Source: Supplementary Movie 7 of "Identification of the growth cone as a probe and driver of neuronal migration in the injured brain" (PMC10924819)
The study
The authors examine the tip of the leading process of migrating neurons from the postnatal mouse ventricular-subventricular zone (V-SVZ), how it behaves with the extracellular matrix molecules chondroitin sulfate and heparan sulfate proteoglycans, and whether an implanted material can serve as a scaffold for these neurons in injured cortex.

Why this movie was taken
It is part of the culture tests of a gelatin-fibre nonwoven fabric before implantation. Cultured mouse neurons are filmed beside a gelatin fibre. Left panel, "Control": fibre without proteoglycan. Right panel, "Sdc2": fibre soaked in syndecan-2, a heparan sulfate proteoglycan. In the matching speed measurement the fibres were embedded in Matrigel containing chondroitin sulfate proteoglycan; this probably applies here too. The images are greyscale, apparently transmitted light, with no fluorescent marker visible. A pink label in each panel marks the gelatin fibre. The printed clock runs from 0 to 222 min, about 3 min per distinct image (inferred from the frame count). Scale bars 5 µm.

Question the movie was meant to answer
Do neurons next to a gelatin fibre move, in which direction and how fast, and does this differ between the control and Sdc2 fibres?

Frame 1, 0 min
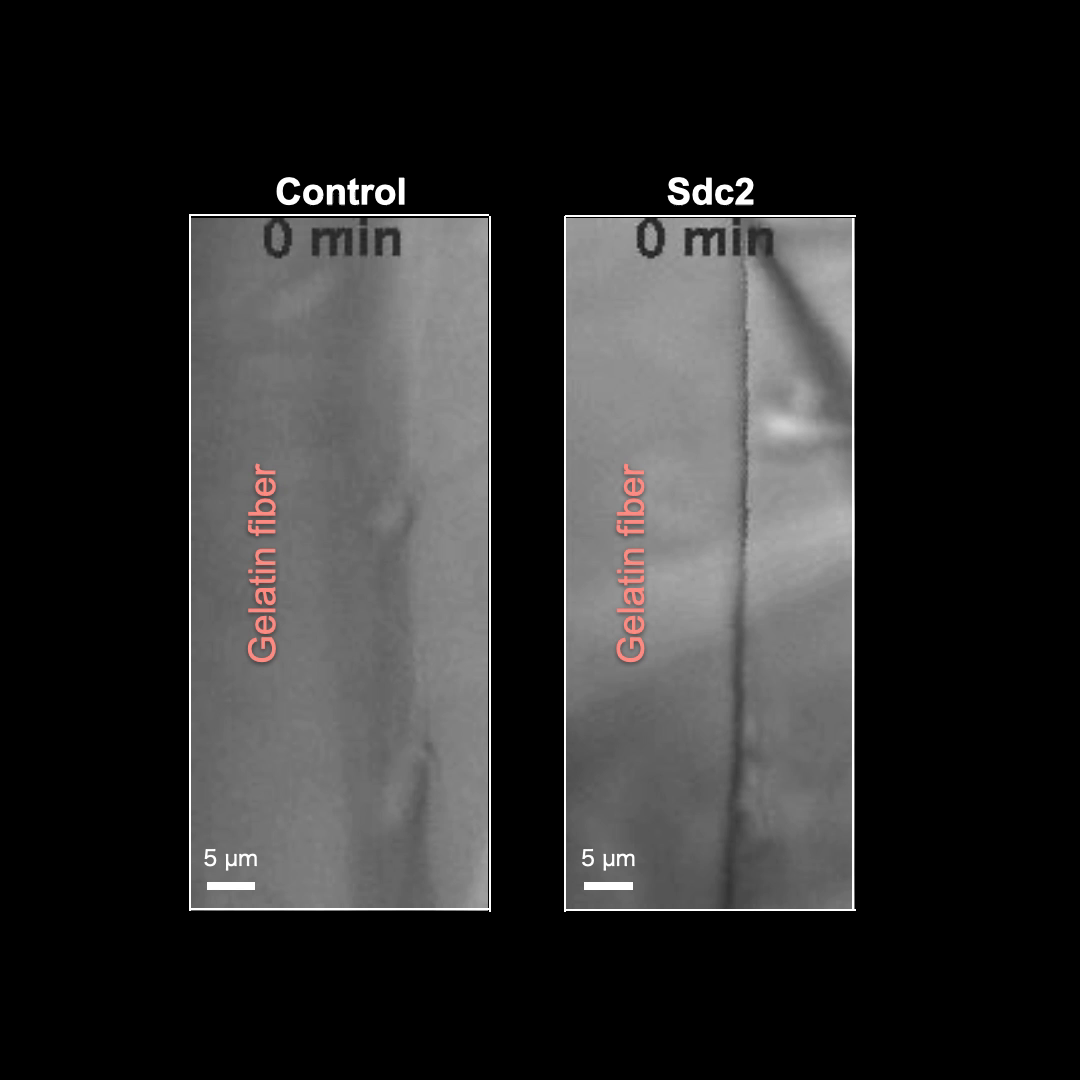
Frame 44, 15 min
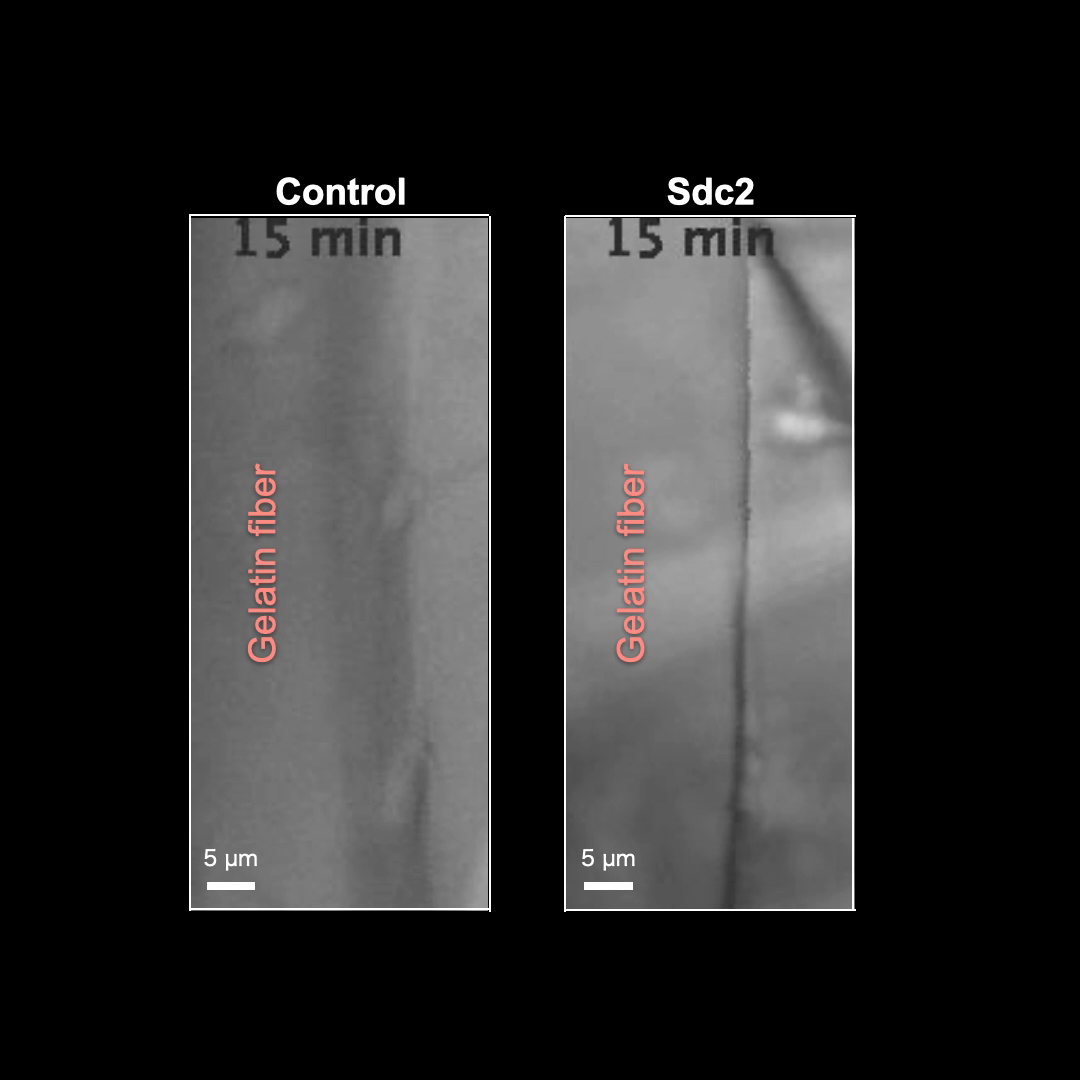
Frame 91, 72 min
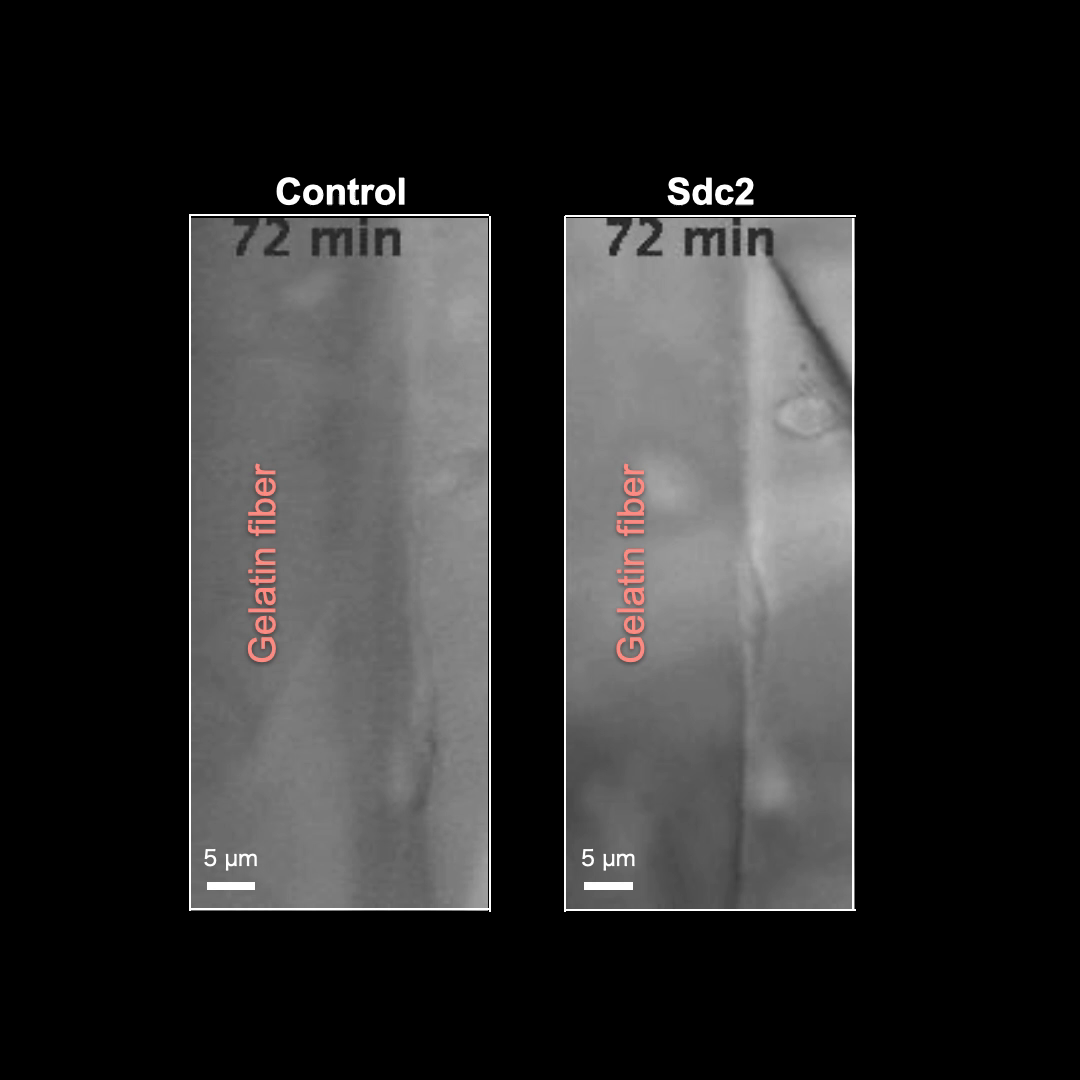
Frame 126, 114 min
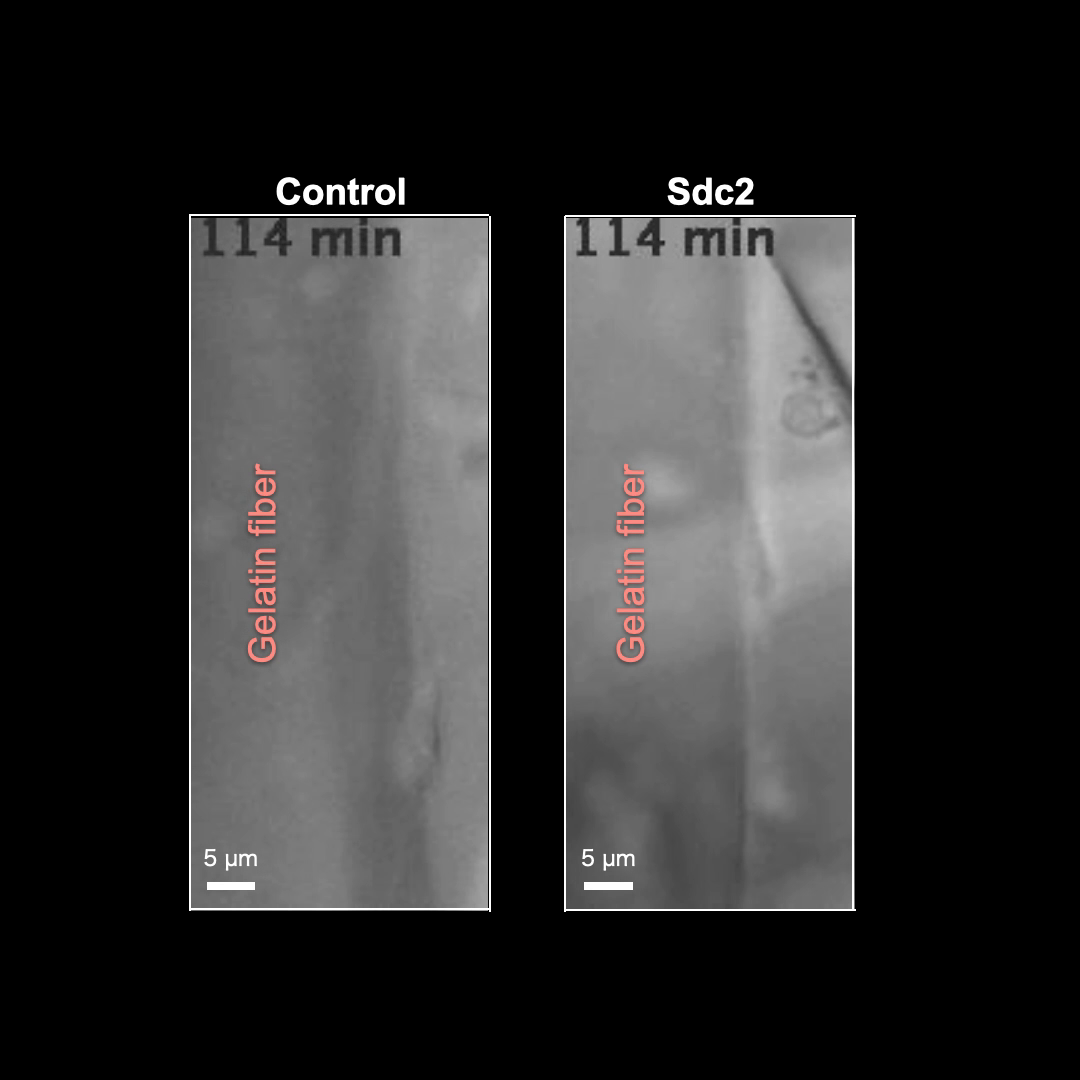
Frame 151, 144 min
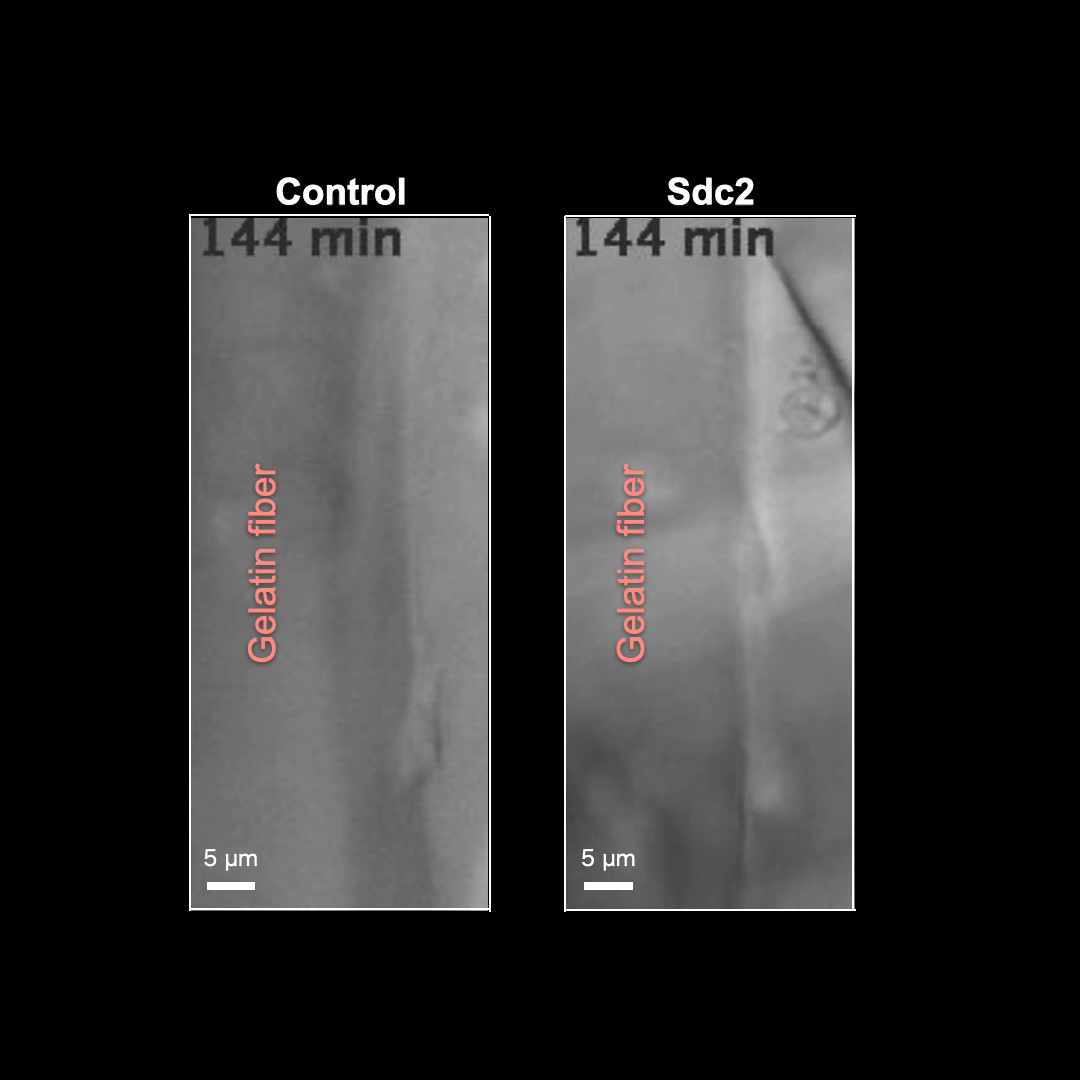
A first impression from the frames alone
A cell over the control fibre appears to shuttle back and forth repeatedly, not just reverse once. Seen: the pale body moves away from the margin until 21-36 min as it rounds up, returns as an elongated body by 42-72 min, shifts away again by about 3-4 µm at 81-87 min, and comes back by 96-102 min. It then shortens and fades. The earlier notes record only the first reversal. Its shape alternates between elongated while moving and compact at the turn. Inference: its polarity may flip repeatedly, with the front collapsing and reforming at the opposite end, so it moves quickly with little net travel. Two cells passing in the same place, or a microglia-like contaminant, are possible.

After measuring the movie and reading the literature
One unlabelled cell shuttles twice beside control fibre
One unlabelled, out-of-focus cell body over the control gelatin fibre really does run back and forth twice along a single straight path of about 9 µm in 100 minutes, ending close to where it began, but similar reversals are already known for migrating young neurons.

A pale, unlabelled cell body over the upper part of the control fibre was said to shuttle back and forth more than once. It does, but this is one cell: 1 of 3 bodies tracked in the Control panel, against 0 of 1 tracked in the Sdc2 panel. The tests that would explain it, a neuronal label and a polarity marker, cannot be run on this movie.

The movie holds 75 distinct images at 3-minute intervals. One bright body can be followed from 0 to 99 min along one straight line, with a sideways scatter of 0.14 µm (0.60 µm at the loosest threshold). It travels about 8.7 µm away from the fibre margin by 33 min, returns by 54 min, dwells, moves out 2.9 µm at 75-87 min and returns by 99 min: 31 µm of path for a net 1.7 µm. A second tracker gives the same two excursions, and three other bodies tracked in the same way do not share them. Excursion 2 also shows in the far edge, which the clock does not clip, and frame-to-frame drift then is under 0.1 µm.

Three cautions. The body is compact at the first turn, not clearly at the second. Its late shortening and fading is at least partly passage beneath the printed clock. And the same stained cells carry a 5 µm bar in Fig. 5f but 10 µm in Supplementary Fig. 6e, so absolute distances may be uncertain by a factor of two if the movie shares the error.

The cause is untested. The reader inferred that the front collapses and re-forms at the opposite end, but no process was resolved. A cell body gliding inside a stable bipolar cell would look the same, and a non-neuronal cell cannot be excluded. I had thought of using the low net/total ratio as evidence of 'exploratory' motility (PMC2780296), but slow neighbouring bodies also fall below its cut-off.

The nearest known result is PMC4522564: cultured interneurons whose bodies move forth and back on laminin and often reverse on N-cadherin, the centrosome mostly staying at one pole. PMC10695954 describes reversal through a new process.

The source paper marks only the lower control cell (Fig. 5e) and plots speed, not reversals (Fig. 5g, Supplementary Fig. 6f). None of four other movies showed it by eye, and none films this setting.

Conclusion: a real observation in one unlabelled cell, a new instance of known behaviour; it supports no claim about control versus Sdc2 fibres.

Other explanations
(1) Soma or nucleus gliding to and fro in a stable bipolar cell, without collapse and re-formation of the front. FOR: exact retracing of one line; precedent in PMC4522564. AGAINST: no process resolved, although defocus could hide it. About 0.3, a subset of the best explanation; not separable from a polarity flip here. (2) Non-neuronal V-SVZ-derived cell (microglia, oligodendrocyte progenitor). FOR: V-SVZ tissue cultures, no marker. AGAINST: smooth oval body resembling the other cells in the panel. About 0.35. (3) Two cells exchanging places. AGAINST: continuous tracks by two methods and one kymograph ridge. About 0.03. (4) Stage drift or focus change. AGAINST: 0.08 µm per frame or less at 72-102 min, and 3 other tracked bodies do not share the excursions. About 0.02. (5) Motion partly in depth: would alter amplitude and apparent rounding, not remove the reversals.

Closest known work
NEAREST: PMC4522564 (opened by keyword): embryonic MGE interneurons on pure laminin form chains in which cell bodies move 'alternatively forth and back'; on N-cadherin they often reverse, the centrosome mostly staying at the same pole of the nucleus. Same: repeated reversal of young neurons in culture. Different: labelled MGE cells on coated glass. PMC2780296 (opened by keyword): one third of motile SVZ cells show local exploratory motility (net/total below 0.4). Same: SVZ cells with little net travel. Different: adult slices, tortuous 3-D paths, motile cells only. PMC10695954 (opened by keyword): polarity reversal through a new process at the soma. Same: proposed mechanism. Different: not measured here. LEFT AS NEW: only the setting, one unlabelled body retracing one line twice beside a gelatin fibre.

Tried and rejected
Two-body exchange: rejected by continuous tracks and kymograph. Stage drift: too small and not shared; the bottom area drifted slowly over 0-150 min, by about 9 px in y as that cell itself crept. Clock clipping as cause of excursion 2: rejected by the unclipped far edge. A process along the line: none resolved. First control tracker FAILED on the lower cell (wrong start position, locked on to the panel border) and was repeated successfully. Ratio below 0.4 as proof of exploratory motility: withdrawn, slow bodies pass it too. Half-maximum edge fails at 132 and 141 min once the body is mostly masked. First montage cropped too low.

